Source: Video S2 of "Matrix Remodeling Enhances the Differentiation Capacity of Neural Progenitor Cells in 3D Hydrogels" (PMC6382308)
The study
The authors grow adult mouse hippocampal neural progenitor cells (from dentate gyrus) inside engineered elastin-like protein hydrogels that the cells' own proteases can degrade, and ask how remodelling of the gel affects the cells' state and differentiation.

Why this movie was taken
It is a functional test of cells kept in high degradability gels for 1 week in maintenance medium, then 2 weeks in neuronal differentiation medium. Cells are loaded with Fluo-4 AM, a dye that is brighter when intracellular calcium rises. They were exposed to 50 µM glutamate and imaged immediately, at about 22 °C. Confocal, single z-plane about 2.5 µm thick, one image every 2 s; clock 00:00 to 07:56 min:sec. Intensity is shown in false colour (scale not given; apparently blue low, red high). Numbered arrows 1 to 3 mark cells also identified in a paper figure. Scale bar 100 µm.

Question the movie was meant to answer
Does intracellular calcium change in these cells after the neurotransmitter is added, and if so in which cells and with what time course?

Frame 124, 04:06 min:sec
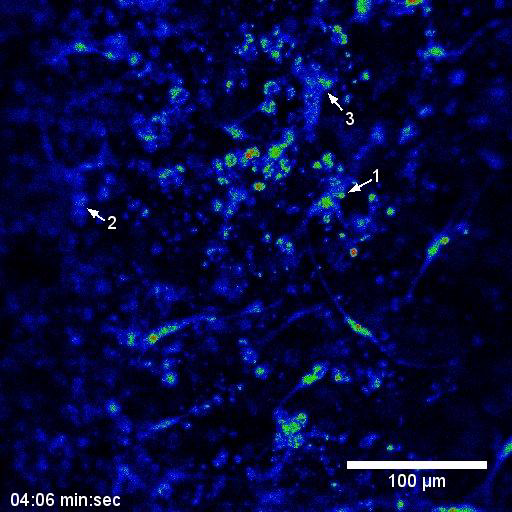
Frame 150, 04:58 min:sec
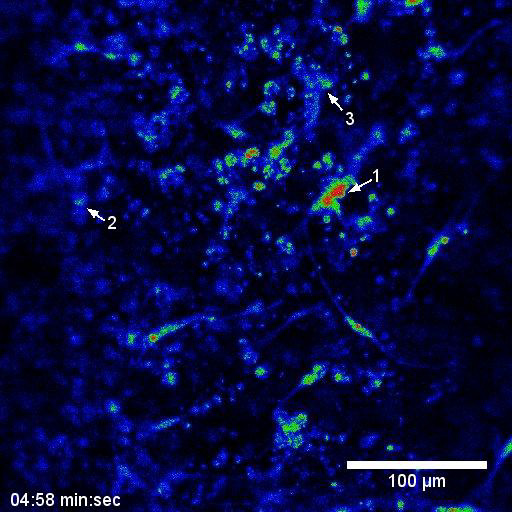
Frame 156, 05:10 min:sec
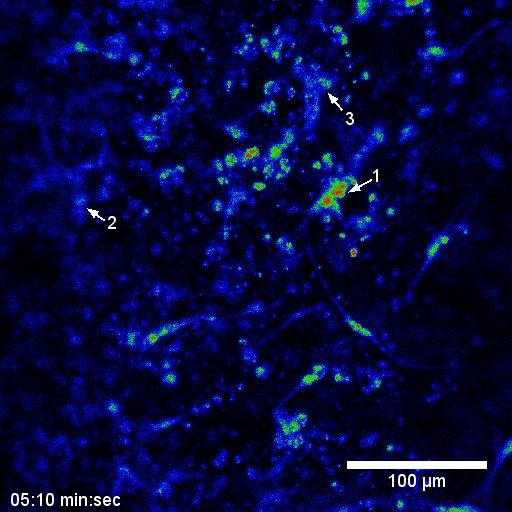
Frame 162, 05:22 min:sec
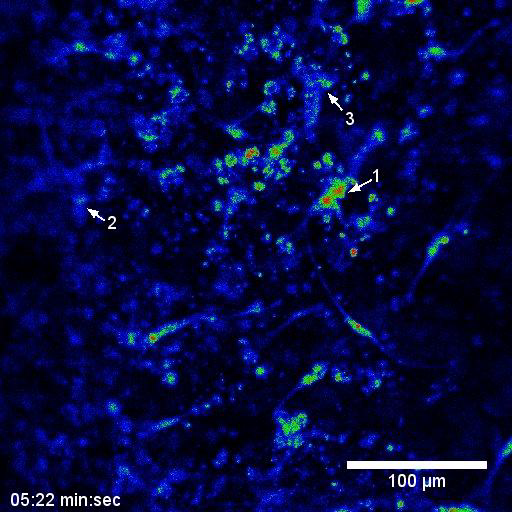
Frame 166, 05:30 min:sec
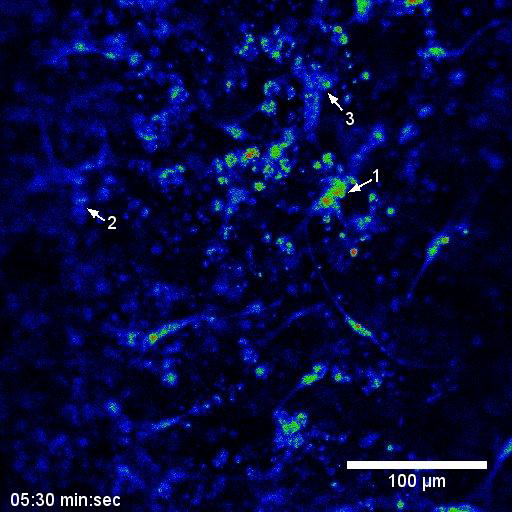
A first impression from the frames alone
A slow calcium wave leaves cell 1 and reaches a body about 47 µm away while a neighbour of that body stays silent. Seen in frames: after the soma ignites, the branch brightens near 04:50 and the far body near 04:56. Their peaks follow in order, with the far body last at about 05:06. The apparent speed is 2 to 2.5 µm/s. Another cell only about 20 µm from the far body shows no comparable rise. Established: electrical spread would look simultaneous at 2 s per frame, while regenerative ER release or a diffusing messenger is slow. Inference: the signal follows a physical path, either inside one cell or through a junction, and is not released broadly into the gel. If the far body is a separate cell, this is the only visible candidate for cell-to-cell signalling in the movie.

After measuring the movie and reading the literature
A slow calcium wave creeps through cell 1
In one cell of the glutamate movie, calcium rises first at a small foot and then spreads at about 2.5 micrometres per second through the cell body and up a thick branch, while one nearby body off that branch also lights up a little later.

What is untested comes first. Nobody blocked gap junctions, emptied calcium stores or labelled membranes, so the number of cells and the mechanism remain inference. The finding rests on one wave in one cell of one movie.

That wave is real. From about 270 s, a rise in calcium travels through cell 1 at 2.45 µm/s, from half-rise at frame 137 in the foot to about 151 at the far body. Independent ROIs give the same order, and plain summed colour gives the same speed beyond the soma (2.45 µm/s). Single colour channels do not, because this colour scale is not monotonic in them. Drift is no more than 0.1 px.

The first reader's account needs two changes. The wave starts not in the soma but at a foot on the lower left, which climbs from frame 107. And the surroundings are not all silent: of five bright bodies measured beside cell 1, four are flat, including the named neighbour, but one about 30 µm from the soma steps up at frames 148-151. None of 104 control sites shows a step as large at any time. It keeps 65% of its rise to the end, whereas cell 1 recovers.

The likeliest reading, about 60%, is active release from stores within one branched cell. The far body has no delay beyond error and rises with the other arm of the fork. The error there is ±1 frame, so a brief stall at a junction is possible. Diffusion from the wave's start fits badly, but a curve with a free, remote origin fits as well as a line, so timing alone does not prove regeneration.

The off-branch body may be a second cell. Its link to cell 1 seems to stall, but the link is faint and that test was chosen after looking. It could also have answered glutamate alone: a dim cell about 215 µm away began near frame 138.

Ordered onsets occurred in 10 of 11 mapped windows, chosen from a detector list: 4 of 4 here, 5 of 5 with GABA, one of them weak, and 1 of 2 in the third movie, near the sampling limit. The two-branch pattern did not recur.

Figure 4B plots cell 1 as one trace and crops away the far branch; the supplement adds nothing on calcium but video legends. The nearest paper opened reports process-to-soma spread in hippocampal astrocytes. What is left as new is this front and the late body.

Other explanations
1. Far body is a second cell reached through a junction: about 20%. For: a body-like bright spot at rest. Against: no delay beyond error, and the other fork arm rises with it. Not excluded.
2. Passive diffusion of calcium or a messenger: about 12%. A distance-squared curve starting at the first point fits much worse (RSS 46.8 against 4.9, n = 12). With a free origin it fits about as well beyond 18 µm (AIC -9.6 against -8.9, n = 9), but the origin runs to the search limit 60 µm outside the path, which makes the curve nearly straight. My earlier fixed-origin comparison was therefore too strong. Diffusing IP3 that feeds release belongs with the lead reading and cannot be separated from it.
3. Messenger released into the gel: about 5% for the main front (4 of 5 measured side bodies flat); open for the off-branch body.
4. Off-branch body answers bath glutamate independently: about 20% for that body. Against: 0 of 104 bright sites step in the same window. For: a dim unlabelled cell about 215 µm away, outside that brightness-limited test, starts near frame 138.
5. Artefact of drift, scatter or colour scale: under 3%.
6. Electrical spread as the front itself: excluded, the ends differ by about 13 frames.

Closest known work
Nearest opened: PMC11089000 (passages), hippocampal astrocytes in vivo: calcium signals reach the soma from processes over seconds. Same: process before soma, seconds. Differs: astrocytes in vivo, population delays; here one front traced in one progenitor-derived cell in gel.
PMC5640625 (opened, passages): astrocyte waves through gap junctions and ATP, 22.6 and 9.3 µm/s; multicellular and faster.
PMC9856934 (opened, passages): Fluo-4 in hippocampal astrocytes at room temperature, cites 15-27 µm/s between cells; no single-cell front measured in the passages read.
PMC6045568 (opened, passages): model of constant-speed ER waves in dendrites, printed as about 1.06 µm/ms; far faster.
PMC4602088 (opened, passages): SVZ progenitors are dye coupled to each other and to glia; makes a junction possible; no calcium front.
PMC3893197 (opened, passages): slow mGluR-dependent calcium oscillations; no front speed in the passages returned.
PMC6382308 (source, opened): same event as a soma trace.
PMC11649242, PMC2928752: abstracts only, not opened.
Left as new: this cell's measured front and the late off-branch body.

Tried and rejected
Fixed-origin diffusion test: replaced, see rivals. Pause before the off-branch body: three plateaus fit better than one constant speed (chi-square 7.7 against 39.7), but the plateau edges were chosen after seeing the data (so the printed 9 degrees of freedom is generous) and link SNR is about 2-3; suggestive only. Pixel null for that body, max z 1.53, was for one fixed window; the 104-site, all-times test replaces it and remains favourable.
Against a smooth wave elsewhere: the left cell's first four points are together (140-140.8), then jump to 148, so its "1.6 µm/s" is not a steady front; in GABA line fits one position failed (32.3±6.2), and two ends run backwards (39.1 to 38.1; 126.9 to 125.6±1.3); in s004 one point (30.3±2.4) was dropped.
Clock digits found by the event detector were ignored. Ten literature searches, openly licensed papers only.

